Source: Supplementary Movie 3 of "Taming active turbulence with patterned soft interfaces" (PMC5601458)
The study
The authors reconstitute an active nematic in vitro, a thin layer of bundled bovine-brain microtubules driven by clusters of Drosophila kinesin-1 and ATP. They place it on an oil and ask how the oil interface affects its flow. Here the oil is the liquid crystal 8CB, whose smectic-A phase forms circular domains (toroidal focal conic domains) at the water interface.

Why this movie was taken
To compare defect trajectories at different activity, which is set by ATP concentration. After a title card, two panels appear side by side, each centred on one circular domain. Confocal reflection (the liquid-crystal interface) and fluorescence (labelled microtubules) are superimposed in grey. Magenta lines are tracked paths of +1/2 defects, the parabolic folds in the filament pattern; the dot is presumably the current position. The matching figure uses 700 and 70 µM ATP; which panel is which is not clear from the frames seen, and left as the higher is only a guess. Clock in min:sec; scale bar 10 µm.

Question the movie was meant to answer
How do defects move over a circular domain, and does this differ with activity?

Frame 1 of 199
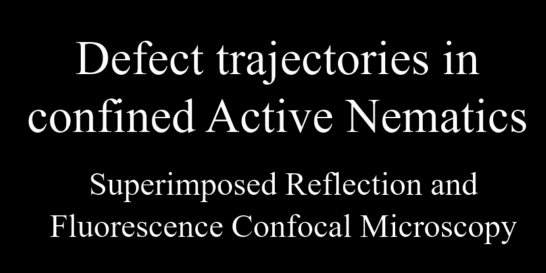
The system is an active nematic, a cell-free sheet in which kinesin-1 motors keep a dense layer of microtubules in constant motion. Microtubules are bundled side by side, and each motor cluster can grip two neighbours at once. As the motors hydrolyse ATP and walk toward the plus ends, they slide apart filaments of opposite polarity, so the bundles extend. In such layers, extending bundles are known to buckle and fold, creating pairs of +1/2 and −1/2 defects that later annihilate with opposite partners. The asymmetric +1/2 fold is driven along its own axis by the active stress, so its path reports the local flow.

That flow also drags the oil beneath. Smectic 8CB slides easily along its molecular layers but resists flow across them. In a toroidal focal conic domain the layers meet the interface as concentric circles, so friction should probably favour motion around the centre over radial motion. The experiment asks whether defects follow that geometry, and whether lowering ATP, which slows kinesin stepping, changes their paths or only their speed.

This frame is only the title card. It calls the nematic "confined", but no microtubules, domain or defects are visible yet, so the system's state cannot be judged.

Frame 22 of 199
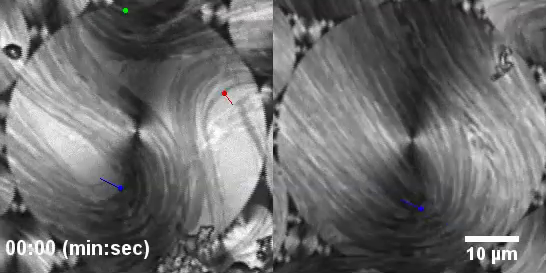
Microtubule bundles now cover both circular domains, and the +1/2 folds already seem to move around the domain centres rather than across them. In the left domain, bundles bend tightly around the tracked defects on opposite sides of the centre, and a third track lies near the rim. Taking each dot as the current position, the two inner defects both advance anticlockwise, nearly at right angles to the radius. That fits easy slip along the circular smectic layers. Two same-handed +1/2 defects would also supply the total charge (+1) of a circulating pattern, though one snapshot cannot show that the pair persists.

The right domain has straighter, more even bundles and one marked fold, also moving anticlockwise. The left layer has smooth patches with few bundles inside its folds, perhaps where extension has pulled filaments apart. The dark wedges at each centre probably come from the liquid crystal, not from microtubules. With the clock at 00:00, the two speeds cannot yet be compared.

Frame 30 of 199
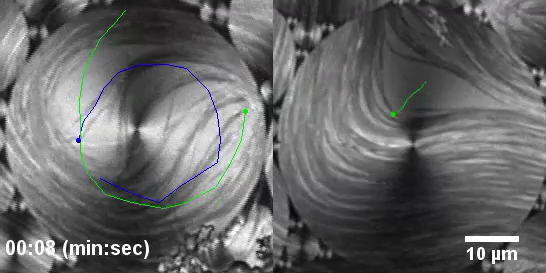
The left domain's active layer has settled into circulation, with two +1/2 folds chasing each other anticlockwise around the centre. One completes about four-fifths of a turn in 8 s (roughly 8 µm/s) at a radius of about 9-16 µm. Easy slip along the circular smectic layers probably guides this rotation. The pairing persists, but its members do not: one original defect spirals inward and its track ends after 4 s, perhaps by annihilation with a −1/2 defect. The fold that entered from the rim then takes its place opposite the survivor.

The right domain does not yet sustain circulation, so the earlier impression of orbiting there was premature. Its fold runs outward and is lost across the rim at about 4 s, leaving nearly straight bundles. These then bend, a filament-poor gap opens, and a new tracked fold moves inward past the centre, as expected from the bend instability of extensile bundles. Its defects look slower, at about 3.5-6 µm/s, tentatively suggesting lower ATP.

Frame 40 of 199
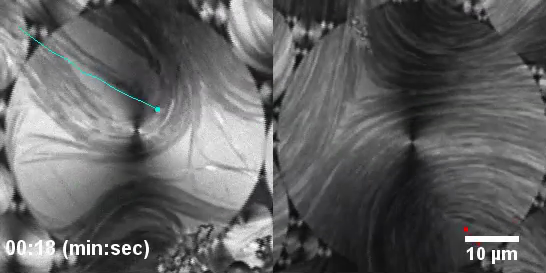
The left domain's circulation breaks down, so "settled" was premature. The longer-lived +1/2 fold finishes about one full anticlockwise turn, at roughly 9-10 µm/s late in its path, while the interior thins to a few strands and the bundles gather at the rim. Extension along the circular layers has probably pushed filaments outward, and the azimuthal band then bends. From about 14 s, a new fold crosses the rim and heads nearly straight toward the centre at about 6.5 µm/s, reaching about 5 µm from it by 18 s. An untracked arch of bundles also bulges in from the opposite rim. The smectic friction may therefore favour orbiting but does not forbid radial motion, and these inflows may refill the depleted core.

In the right domain, the fold runs straight on and leaves across the rim by 13 s at 5-6 µm/s, without orbiting. The triangular gap behind it, bordered by bundles on three sides like a -1/2 defect, mostly closes. The speed difference between domains thus depends on when it is measured, and assigning ATP levels remains tentative.

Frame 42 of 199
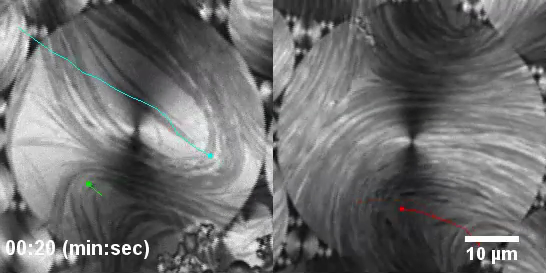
The left domain seems to be building a new circulation of opposite handedness. The fold that came straight in passes within about 5 µm of the centre, veers slightly clockwise and carries on outward at 6-7 µm/s. A second fold is now tracked in the arch on the other side, about 13 µm out and moving almost exactly along the circle, also clockwise. Concentric smectic layers ease slip equally both ways, so a chance bend probably sets the handedness; whether the pair will orbit is not yet shown, as the first still moves mainly radially. Bundles swept along with it fill the bare area ahead, while extension opens a new filament-poor oval behind it.

In the right domain, a new fold enters from the rim and turns into a clockwise, nearly tangential course about 13 µm from the centre, the first sign of layer-guided motion there since its early track. At about 6.3 µm/s it matches the left domain's fold, weakening my earlier speed-based hint about ATP.

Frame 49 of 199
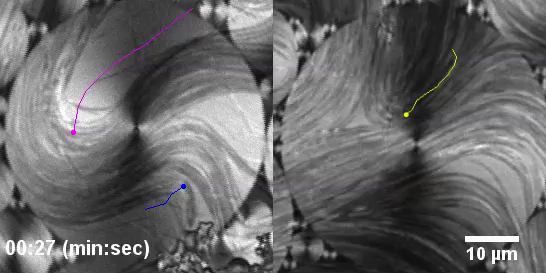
The left domain's layer returns to anticlockwise circulation, so my predicted clockwise pair was wrong: one of its folds ran straight out across the rim by 22 s, and the other ran out to the opposite rim and was lost by 25 s. Their exit leaves bundles spanning the domain, which then bend into an S. A new +1/2 fold entering from the rim advances inward at about 6 µm/s, then turns and follows a circle about 12 µm from the centre at roughly 8 µm/s. Gaining speed as it turns tangential fits low friction along the smectic layers, though active stress could also vary locally. A second fold appears across the centre at 26 s, also moving anticlockwise at 4-5 µm/s, restoring a co-rotating pair.

In the right domain, the fold's layer-guided arc was brief; it drifted outward and left by 25 s. Another fold heads mainly inward at only about 3 µm/s, reaching about 5-6 µm from the centre. This may reflect lower ATP, but its largely radial course may also meet more friction, so speed alone cannot decide.

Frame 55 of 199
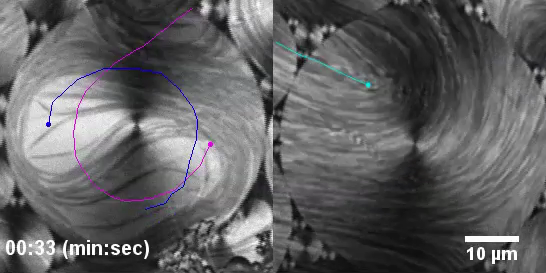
The left domain's layer now circulates as a well-formed rotor: in 6 s its two +1/2 folds sweep anticlockwise through about 0.45 and 0.65 of a turn. They were unevenly spaced, but the faster one closes the gap until they sit nearly opposite each other, as mutual repulsion between like-charged defects would favour. Bundles spanning the centre turn with them, so the fluid core rotates too. The second fold speeds up from about 5 to 10 µm/s; the first averages about 6. Extension continues during rotation, leaving sparse strands in the folds' wakes. Both folds also drift outward, to about 14 and 16 µm, so the orbit may not last.

In the right domain, the slow inward fold is lost near the centre and the bundles there become smoother, perhaps through annihilation with a −1/2 defect. A new fold crosses the rim from about 30 s and runs mostly inward at about 6 µm/s, so radial friction alone cannot explain the earlier 3 µm/s. ATP assignment stays open, although sustained rotation appears only on the left.

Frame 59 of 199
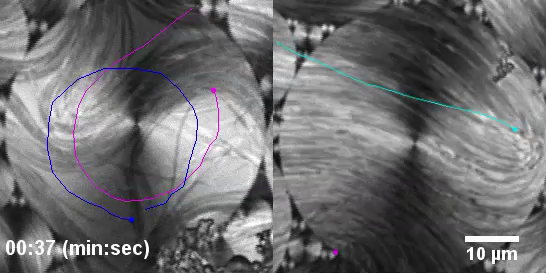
The left domain's rotor falters as the ring of bundles around it opens. One fold completes almost a full anticlockwise turn but slows from about 9 to 4 µm/s while drifting nearly 18 µm from the centre. Its partner advances only a tenth of a turn at 2-4 µm/s, so they end about 120° apart instead of nearly opposite. Bundles that curved along the rim now run out across it, probably diverting stress from rotation. Beside this opening, the layer buckles into a new untracked arch that advances inward and anticlockwise. A three-sided, filament-poor gap behind it resembles a −1/2 defect, suggesting defect-pair creation. The arch might replace a departing fold.

In the right domain, the fold crosses nearly straight at about 7 µm/s, passing some 8 µm from the centre and nearing the opposite rim, with aligned bundles behind it. Smectic layers here fail to bend its path into an orbit. Another fold is just marked at the rim. With similar speeds in both domains, ATP levels remain unresolved.

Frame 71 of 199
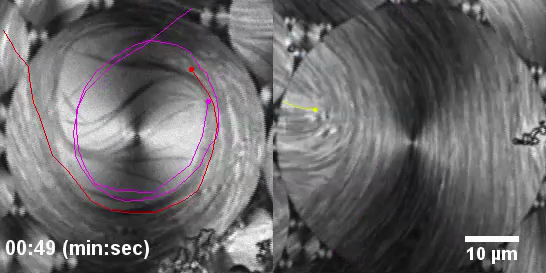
The left domain's layer restores its rotor as the ring of bundles closes again. One fold is lost about 17 µm out by 38 s. Its replacement is not the arch I flagged, whose bundles straighten out, but a fold crossing the rim, which turns anticlockwise 15-18 µm from the centre at mostly 6-8 µm/s. The surviving fold completes another turn, tightening to about 12 µm and speeding up from 3 to 10 µm/s, which suggests the closed ring again channels stress along the smectic layers. It gains on its partner until they lie about 7 µm apart on the same side, so mutual repulsion does not reliably hold them opposite. The core thins to S-shaped strands.

In the right domain, a fold crosses almost straight at about 6 µm/s, roughly perpendicular to the last one, and exits by 46 s. Each passage leaves bundles aligned along its path; these then bend sideways, and the next fold enters across them, as now. Bend instability therefore seems to produce alternating crossings rather than rotation. ATP levels remain unresolved.

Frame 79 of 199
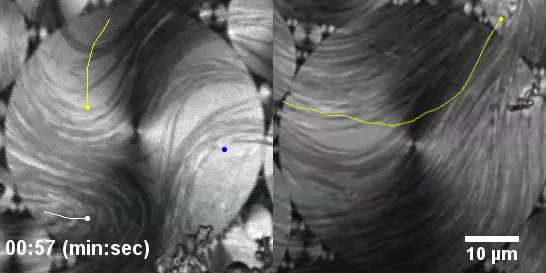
The left domain's rotor ends because the ring that guided it buckles. Its two folds still race anticlockwise side by side at about 11 µm/s around 50 s, but by 52 s extension has left only stray strands in the core, too few to define folds, and both tracks end. The closed ring, which I thought stabilised rotation, then bends inward at three places and opens outward between them, as expected of extending bundles compressed along a circle. The three-sided void at 54 s resembles a −1/2 defect; three incoming +1/2 folds would conserve the ring's +1 charge. By 57 s two folds advance inward at about 8 µm/s, both veering anticlockwise, and a third is newly marked opposite. Together they refill the core, perhaps seeding a new rotor.

In the right domain, the fold crosses at 5-6 µm/s, passes about 4 µm from the centre, then turns outward rather than around it and exits by 57 s. Bundles close its wake. This supports alternating crossings; the left layer's greater speed hints at higher ATP, still tentatively.

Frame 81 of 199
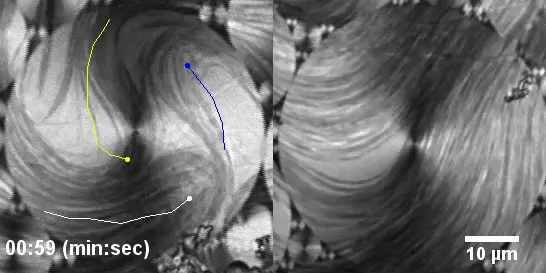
The left domain's layer spins up a new anticlockwise rotor, as I had guessed, this time from all three inflowing folds. The two outer ones barely change radius over the last second (about 16 µm), sweeping just over a sixth of a turn in 2 s at roughly 9 and 10 µm/s. Neither is still heading inward, which fits easy slip along the circular smectic layers. The third moves at about 7 µm/s but turns more sharply, over a quarter turn, because it curves around the core only 6 µm from the centre. Sharing one handedness suggests that each fold's flow carries its neighbours along. Bundles now spiral across the core, with filament-poor voids behind the folds. Three +1/2 defects exceed the +1 charge of a simple rotor, so unless a −1/2 defect is nearby, one fold will probably leave or annihilate.

In the right domain, no fold is tracked and the bundles change little, keeping their bend beside the centre. That pause fits weaker driving there, but does not establish lower ATP.

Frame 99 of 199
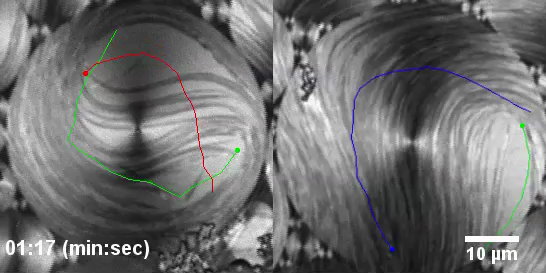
The left domain's rotor repeats its cycle: it spins up, extends apart, buckles and re-forms. All three folds orbit anticlockwise until 65 s, mostly at 5-11 µm/s, with one step briefly reaching 13-14 µm/s. One drifts out to nearly 20 µm, the inner one spirals from 6 to 13 µm, and the third moves in to about 12 µm. By 68 s two are no longer tracked, fitting my guess that the extra charge would be lost, though whether by exit or annihilation is unseen. The bundle ring is then bent and broken open around large filament-poor voids, about 14 s after the similar buckling at 54 s. Two folds enter from opposite sides by 71 s and again turn anticlockwise, and the ring closes by 77 s.

In the right domain, folds now circulate anticlockwise too. One follows the rim for about a quarter turn between 61 and 66 s. The next sweeps about two-thirds of a turn, mostly at 5-7 µm/s and peaking at 9-10 µm/s, before nearing the rim, and another follows along the opposite rim. My "alternating crossings rather than rotation" was therefore too strong: smectic layers probably guide defects here too. Lower typical speed still hints at lower ATP, only tentatively.

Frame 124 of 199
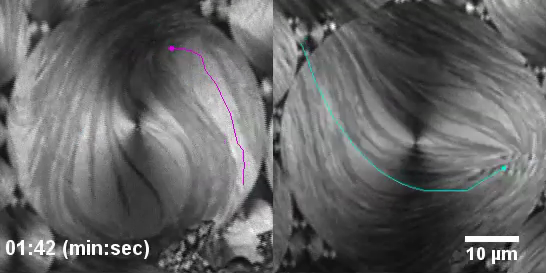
The left domain's layer loses its rotor and is slow to rebuild it. Until 81 s, two folds still orbit anticlockwise at about 9 µm/s. By 83 s neither is tracked, and the bundle ring has opened across the rim around a three-sided void, as at 54 and 68 s. Folds then flow in from different sides, mostly one after another. Each moves inward, most at about 6 µm/s, and veers anticlockwise; one exits, one fades, and the newest follows the rim 16-19 µm out. With no partner tracked opposite at 102 s, the core is drawn into sparse strands.

In the right domain, three successive folds also bend anticlockwise, averaging 5-7 µm/s, and each sweeps roughly half a turn around the centre. Two then run out across the rim and the third is heading outward.

Without its rotor, the left layer is no faster than the right, so its higher peaks may partly reflect organised circulation rather than ATP alone. The shared handedness is unexplained: concentric layers favour neither direction, so leftover flow probably biases each new fold.

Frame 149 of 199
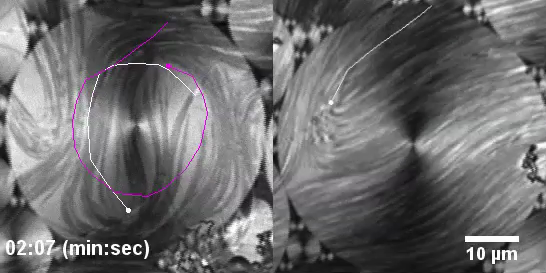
The left domain's layer goes through a whole cycle: it stretches apart, buckles and rebuilds its rotor. A lone fold sweeps about three-quarters of a turn (roughly 270°) anticlockwise at 8 µm/s in 7 s, and by 110 s extension has packed the bundles into a closed ring around a nearly empty core. By 115 s the ring has bent inward in broad arches around filament-poor voids. One fold dives in, then swings anticlockwise around the centre at nearly 9 µm/s. By 123 s two folds sit nearly opposite at 12-13 µm, and each covers about half a turn in 4 s at 9-10 µm/s. Anticlockwise motion returns even after the core empties, so leftover flow in the ring or oil probably carries the handedness.

In the right domain, one fold appears partway out and runs straight to the rim. The next crosses, passing about 7 µm from the centre at 5 µm/s. Another bends anticlockwise but drifts out to the rim at similar speed while a further fold skirts the opposite rim, also anticlockwise, and a last one follows the drifting fold's route. The domain's turning folds share one handedness throughout, but none orbits.

I gave organised circulation too much credit for the left's speed: its folds run fast without a tracked partner, favouring higher ATP there, although sparse bundles could also help.

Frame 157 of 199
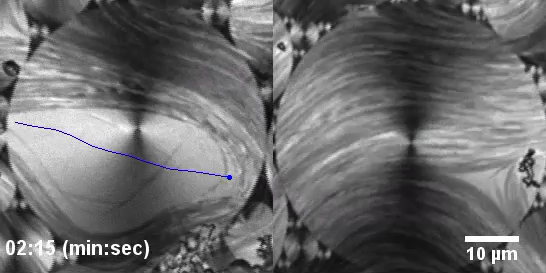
The left domain's layer loses its rotor to a single +1/2 fold that drives straight across, much like the right domain's crossings. By 2:08 one member of the pair is no longer tracked, and by 2:10 the other has run out to the rim at about 7 µm/s. Bundles left spanning the core then bend sideways as a new fold enters roughly perpendicular to them, as expected of bend instability. It covers about 37 µm in 5 s (7-8 µm/s), passing about 6 µm from the centre with little turning, so active stress here overcomes smectic guidance. Bundles pile into arcs ahead of it and along its flanks, leaving a nearly bare core with only stray strands.

In the right domain, the fold covers about 10 µm in one second and 8 µm in the next, reaching the rim at 2:09. That weakens my argument from peak speed for higher ATP on the left. A three-sided, −1/2-like gap then opens near the rim and partly closes, while bundles below the centre arch inward, perhaps starting another crossing.

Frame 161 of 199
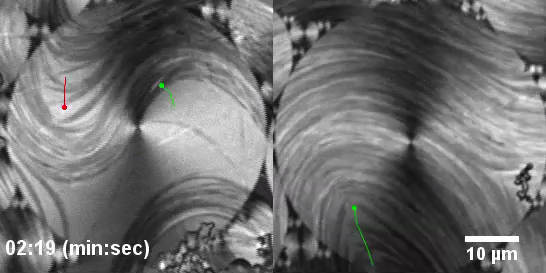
The left domain's crossing becomes the start of a new anticlockwise rotor. The old fold leaves across the rim by 2:16, and the band of nearly straight bundles along its path buckles into an S within about 2 s, as expected when motors extend filaments that have no room to lengthen. By 2:18 each bend holds a +1/2 fold, arising within the band rather than crossing the rim. They advance about 4-6 µm in a second in opposite directions on either side of the centre, so both turn anticlockwise, at radii of roughly 14 and 9 µm and about 105° apart. The earlier crossing also passed the centre in the anticlockwise sense, so its leftover flow probably biased the S. Sustained orbiting is not yet shown.

In the right domain, the arching bundles do start another inward run. A fold crosses the rim at 2:17 and heads mostly inward at 5-6 µm/s, slanting clockwise, while the three-sided gap fills. The similar speeds still leave ATP levels unresolved.

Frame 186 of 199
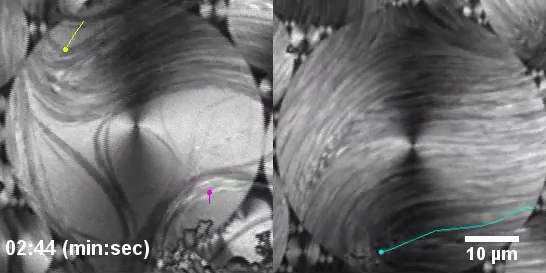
The left domain's layer sustains the orbiting I left open, passing through two rotor cycles before its bundle ring buckles again. From 2:19 the two folds sweep about 0.6 and 0.7 of a turn anticlockwise in 8 s, while the ring closes around a thinning core. By 2:31 the ring has opened, an S of bundles spans the core and newly tracked folds flank it. One covers nearly a full turn in 9 s, reaching 12-13 µm/s, close to the fastest seen. At 2:44 both are gone, the core is almost bare, and two new folds move inward with an anticlockwise slant. The roughly 13 s between buckled states (2:18, 2:31, 2:44) probably reflects the time bundles need to extend, thin and bend.

In the right domain, folds still cross without orbiting, mostly at 5-7 µm/s. Two follow clockwise chords and one runs straight through the centre, briefly reaching 9 µm/s. Flow speed saturates with ATP: bulk microtubule-kinesin fluid reaches half its top speed at about 270 µM (PMC9630547), so 700 against 70 µM would make it about 3.5 times faster if this layer behaves alike. The gap seen here is much smaller, so the left's higher peak favours higher ATP there only tentatively.

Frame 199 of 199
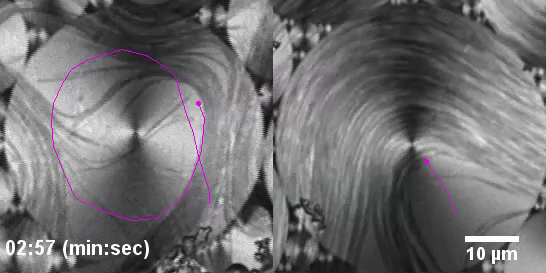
The left domain's layer completes one more rotor cycle, on the same roughly 13 s beat (2:18, 2:31, 2:44, 2:57). The two inflowing folds swing anticlockwise and each sweeps about a full turn in 11 s, mostly at 6-11 µm/s, staying about 110-175° apart at radii of mostly 12-19 µm. Circular smectic layers probably guide this orbit while extension drains the core: the S of bundles seen at 2:51 thins to strands by 2:53. By 2:57 one fold is no longer tracked, and the ring has opened across the rim beside a filament-poor gap, so the survivor turns alone.

In the right domain, the old fold slows to 2-3 µm/s and leaves by about 2:48. The nearly straight bundles then arch slowly around the centre, a gap opens, and a new fold runs inward at about 4 µm/s. This lull and slow bending, against rapid recycling on the left, strengthen the case for higher ATP there. Bundle density also differs, however, so that assignment remains an inference.

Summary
Kinesin clusters use ATP to slide microtubules of opposite polarity apart, so bundles lengthen, bend and fold. The folds are +1/2 defects, which active stress drives along their own axes. The oil beneath resists flow across its smectic layers more than along them, which probably favours circular motion in each domain.

In the left domain, the layer repeatedly built and lost a rotor. Two or three folds orbited anticlockwise (0:33, 0:59, 2:07) while extension drained the core and packed bundles toward the rim. The ring then buckled or opened (0:54, 1:08, 1:23), and inflowing folds refilled the core. A pair was usually missing from about 1:23 to 1:58, and one fold drove nearly straight across around 2:15. From 2:18 the cycle repeated about every 13 s until 2:57.

In the right domain, bundles usually stayed denser. Folds mostly crossed or curved partway before leaving, and straight bundles left behind bent to admit the next. Their sense changed in long runs: clockwise from about 0:17 to 0:57, anticlockwise from about 1:01 to 2:09 (one made two-thirds of a turn near 1:17), and mostly clockwise after 2:17.

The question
The movie answers this partly. Defects over a circular domain can orbit its centre: left-domain tracks follow closed or nearly closed anticlockwise loops (frames 34, 68, 89, 182, 199). They can also enter, cross and leave (frames 42 and 157). The domains clearly differ: about 87% of left-domain defect steps run nearly along the circle, against 44% on the right, where folds mainly cross or turn partway (frames 71, 79, 161, 186), with frame 99 the main exception.

Left-domain folds average about 7 µm/s and peak at 13-14; right-domain folds average about 5.5 and peak near 10, so the ranges overlap widely. The left bundle pattern also changes faster. This suggests higher ATP on the left. Lower activity is expected to lengthen the buckling wavelength (PMC10321743), which might explain why the right domain keeps straighter bundles and rarely holds a pair. However, neither panel is labelled, bundle density differs, only one domain represents each condition, and the speed gap is smaller than bulk active fluid would predict for a tenfold ATP difference (PMC9630547). The movie does not establish that activity causes the difference.

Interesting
First, the left rotor's buckled states recur about every 13-14 s, early (0:54, 1:08, 1:23) and late (2:18, 2:31, 2:44, 2:57), with an irregular stretch between. This may be the time bundles need to extend, thin and bend. The rhythm is clear, but it is not a fixed clock. In the authors' Supplementary Movie 5, a swirl about 150 µm wide collapses and re-forms roughly every 2 min, so domain size may matter; ATP could differ too. Longer recordings across ATP concentrations and domain sizes would show what sets it.

Second, sustained left-domain orbits are anticlockwise even after the core empties, although concentric layers favour neither direction. The authors' Supplementary Movie 2 shows domains in one field holding opposite rotation for about 200 s, so no single global bias sets it. Leftover flow may carry the handedness, or neighbours may impose it; the cause is a guess. Tracking oil flow with beads and restarting from rest with caged ATP would help.

Third, the rim is not a closed wall: folds cross it inward and outward (frames 42, 79), possibly resupplying bundles to the core and coupling neighbouring domains. The crossings are clear; their role is uncertain. Comparing isolated with crowded domains, or photobleaching bundles outside the rim, could test it.

